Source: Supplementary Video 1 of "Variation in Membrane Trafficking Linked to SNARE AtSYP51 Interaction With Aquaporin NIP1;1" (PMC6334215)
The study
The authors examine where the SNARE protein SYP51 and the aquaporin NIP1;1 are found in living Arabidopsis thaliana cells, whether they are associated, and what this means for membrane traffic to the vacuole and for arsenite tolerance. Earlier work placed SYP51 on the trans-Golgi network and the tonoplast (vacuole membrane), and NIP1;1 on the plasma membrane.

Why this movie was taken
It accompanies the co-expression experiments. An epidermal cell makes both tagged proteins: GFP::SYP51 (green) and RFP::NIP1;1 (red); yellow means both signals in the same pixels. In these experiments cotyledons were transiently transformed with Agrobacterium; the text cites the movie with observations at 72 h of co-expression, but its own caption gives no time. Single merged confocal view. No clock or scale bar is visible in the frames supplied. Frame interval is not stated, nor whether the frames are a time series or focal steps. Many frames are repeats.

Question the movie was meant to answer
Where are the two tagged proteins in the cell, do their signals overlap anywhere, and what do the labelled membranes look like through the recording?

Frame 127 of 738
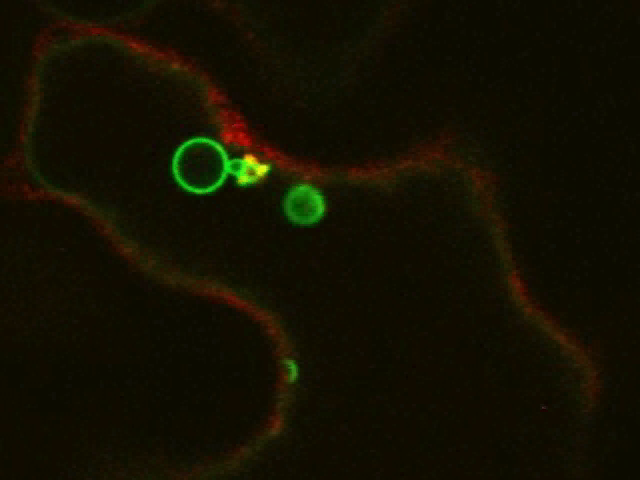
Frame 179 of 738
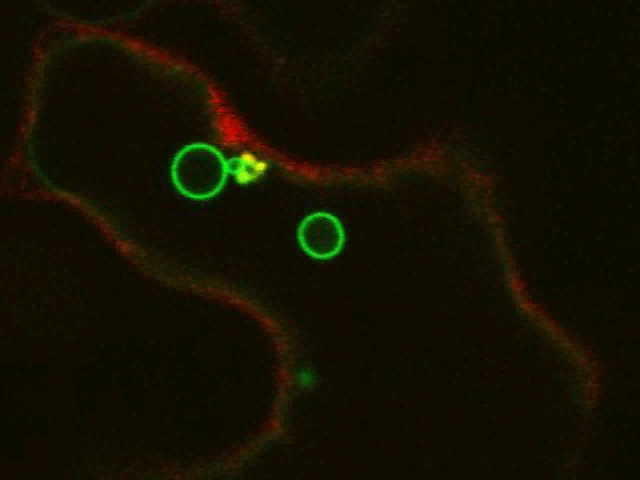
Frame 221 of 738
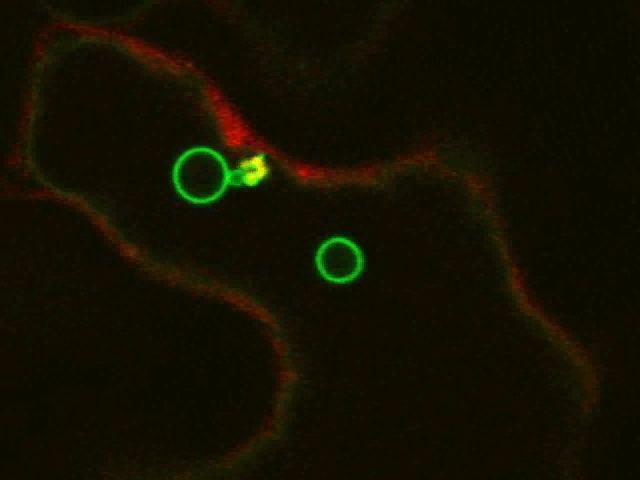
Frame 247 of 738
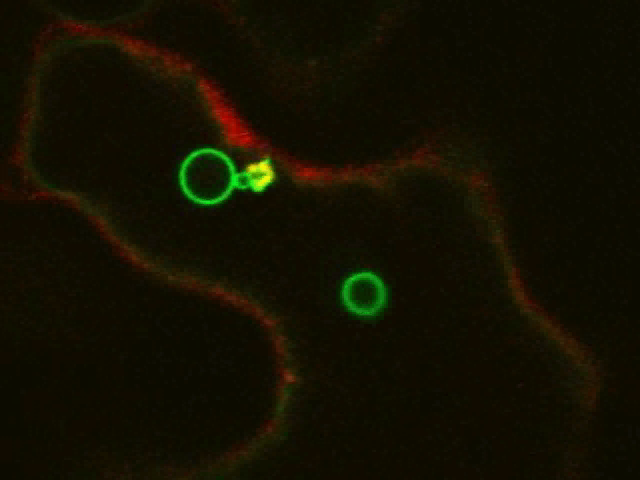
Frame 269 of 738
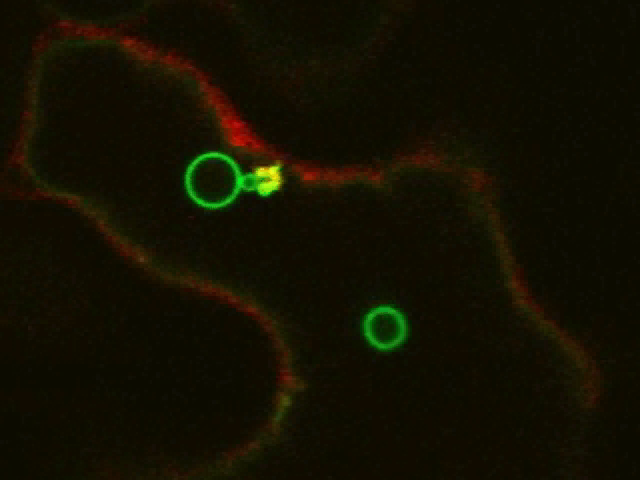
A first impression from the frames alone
Every clearly displaced SYP51 body ends up travelling the same general way, and the three main ones follow almost parallel tracks with no counter-flow in this plane. Seen: the second sphere (about 221-325), the large sphere (525-609) and the small ring (630-735) cross the wide part of the vacuole on nearly the same heading. Their tracks lie side by side rather than on one line. The opposite-cortex assembly (325-378) and the late spot (714-735) also move toward the same part of the cell. The two spheres and the ring are slow near the cortex and generally faster after entering the open vacuole, and the margins stay far stiller than the bodies. Inference: a broad, persistent sap flow dragged by streaming cytoplasm could explain side-by-side tracks better than one shared strand. A return flow would then have to lie at another depth. Established: cytoplasmic streaming drives vacuolar circulation in giant algal cells, but I know of no standard picture of steady vacuolar flow in pavement cells. Hidden parallel strands remain possible, and the large sphere slowed at 563-585 while the ring kept pace, which weakens a uniform flow.

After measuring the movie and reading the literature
Vacuole bulbs share a heading; flow unproven
In one leaf-surface cell, three of three membrane balls that could be followed across the vacuole took nearly the same heading, but their speeds did not match well place for place, two of the three carried attachments and the image plane changed part-way, so the movie cannot show that flowing vacuole sap carried them.

What cannot be tested comes first: there is one cell, one movie, no clock, no tracer, no actin disruption. What moves the bodies is therefore open. Bulbs are known membrane structures in plant vacuoles, and overexpressed GFP::SYP51 makes many.

Seen: three of three bodies that crossed the open vacuole did so on net headings of 54, 53 and 58 degrees, with straightness above 0.99. The second sphere went 326 px while sampled margins changed 3 px or less, so drift did not move it. Each began slowly and then sped up. Speeds were not ordered by size, which disfavours settling and would suit fluid drag.

Several supporting claims fail. The two spheres ran almost one route, a median 14 px apart; only the ring ran apart. Of three other bodies, none adds firm support: one headed 30 degrees away and two moved too little relative to margin changes. From frame 521 to 601 all six sampled margins moved inward by 11-26 px. A neighbouring cell's outline retreated too, which favours a change of optical plane. Late movement of the large sphere, and the ring's whole course, fall during or after it.

A steady current should give similar speeds at the same place. Between the two spheres the match is weak, r = 0.35, and 0.41 in the stretch before the plane change. While both were visible, the large sphere and the ring had anticorrelated speeds. This lowers, without excluding, the flow reading; flow could be unsteady.

Traction is not established either. Two of three bodies had attachments. The large sphere's appendage points along its travel late in the crossing, but earlier it was often 15-80 degrees off its slow movement, and at the very start behind it. The ring's neck points back to the cortex, so it shows restraint, not a forward pull; the ring sped up once the neck was lost. The second sphere and the freed ring had nothing visible ahead. No strand was found in plane along the spheres' route, where the same measure saw wall tonoplast readily. A hidden strand remains possible.

The best reading is that bulbs, some still attached, crossed along a route framed by cell shape, by traction, sap drag or both. Figs 5 and 6 and Supplementary Figs 3 and 4 are static, and the passages read report no motion analysis. The nearest opened paper, PMC1190192, already describes tethered spheres moving within the vacuole. What is left as new is the shared heading, three of three bodies in one cell.

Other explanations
1. Broad sap flow as main cause, about 0.22. For: 3 of 3 nearly parallel straight courses; speeds not ordered by size; no in-plane strand found. Against: weak same-height speed match between S2 and L (r = 0.35; 0.41 before the plane change); at y=410, 2.63 against 1.16 (during the plane change); L and R anticorrelated; attachments on 2 of 3; no tracer. Unsteady flow would survive the speed test.
2. Cell geometry with successive release from one cortical side: explains much of the shared heading without coherent flow. R runs near the right wall, local slope about 47 deg (inference). If headings were free over 90 deg, three within 4.6 deg would occur about 0.8% of the time, 1.7% over 60 deg; against this rival unless geometry is very restrictive, but the pattern was chosen after looking.
3. One shared hidden strand: possible for S2 and L (median 14 px apart), not for R. Not seen in plane.
4. Specimen drift or plane change: rejected for S2 and early L; contaminates late L, R, rim and late spots.
5. Settling or buoyancy: disfavoured, speeds not size-ordered and not constant. Stage orientation unknown.
6. Brownian motion: rejected by straightness of at least 0.992.

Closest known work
Nearest, opened in passages: PMC1190192, spherical tonoplast structures moving inside the vacuolar lumen yet seemingly tethered to the peripheral membrane. Same: moving, tethered bulbs. Differs: PEG-stressed tobacco suspension cells; no shared heading in the passages read. Left as new: 3 of 3 bulbs in one Arabidopsis pavement cell crossing on headings within 4.6 deg.
PMC4411111 (passages): Arabidopsis bulbs of 1-10 um, highly dynamic, associated with tonoplast or transvacuolar strands; about 4 strands per cotyledon epidermal cell. Same structures and tissue; no common direction seen.
PMC3438137 (passages): DMP1-eGFP bulbs in tobacco epidermis, comparable in motility to earlier ones.
PMC2784467 (passages): TIP-labelled bulbs in roots; localisation.
PMC12329210 (passage): streaming review; nothing on sap flow in the passage returned.
PMC4591342 (abstract opening only): velocimetry of cytoplasm, not sap.
PMC2151705 could not be opened. Vacuolar circulation in giant algal cells is established knowledge, not checked here.

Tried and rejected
Repeated frames collapsed to about 178 source frames. Whole-image drift estimate unreliable after 525 (regions disagree), so margins were followed singly; some early margin peaks are bulbs passing the profile. Faint halo behind spheres may be compression ghosting or defocus; not counted as a strand. Static-strand search found nothing, with wall tonoplast as positive control. Steady-field speed test came out weak. Appendage-heading alignment holds late but not early; bearings at 440-545 not relied on. Neighbour-outline test favours a plane change over narrowing of this cell alone. Settling and Brownian motion rejected as above. Ten literature searches found no paper on sap flow in pavement-cell vacuoles; a limit of the search, not proof of absence.

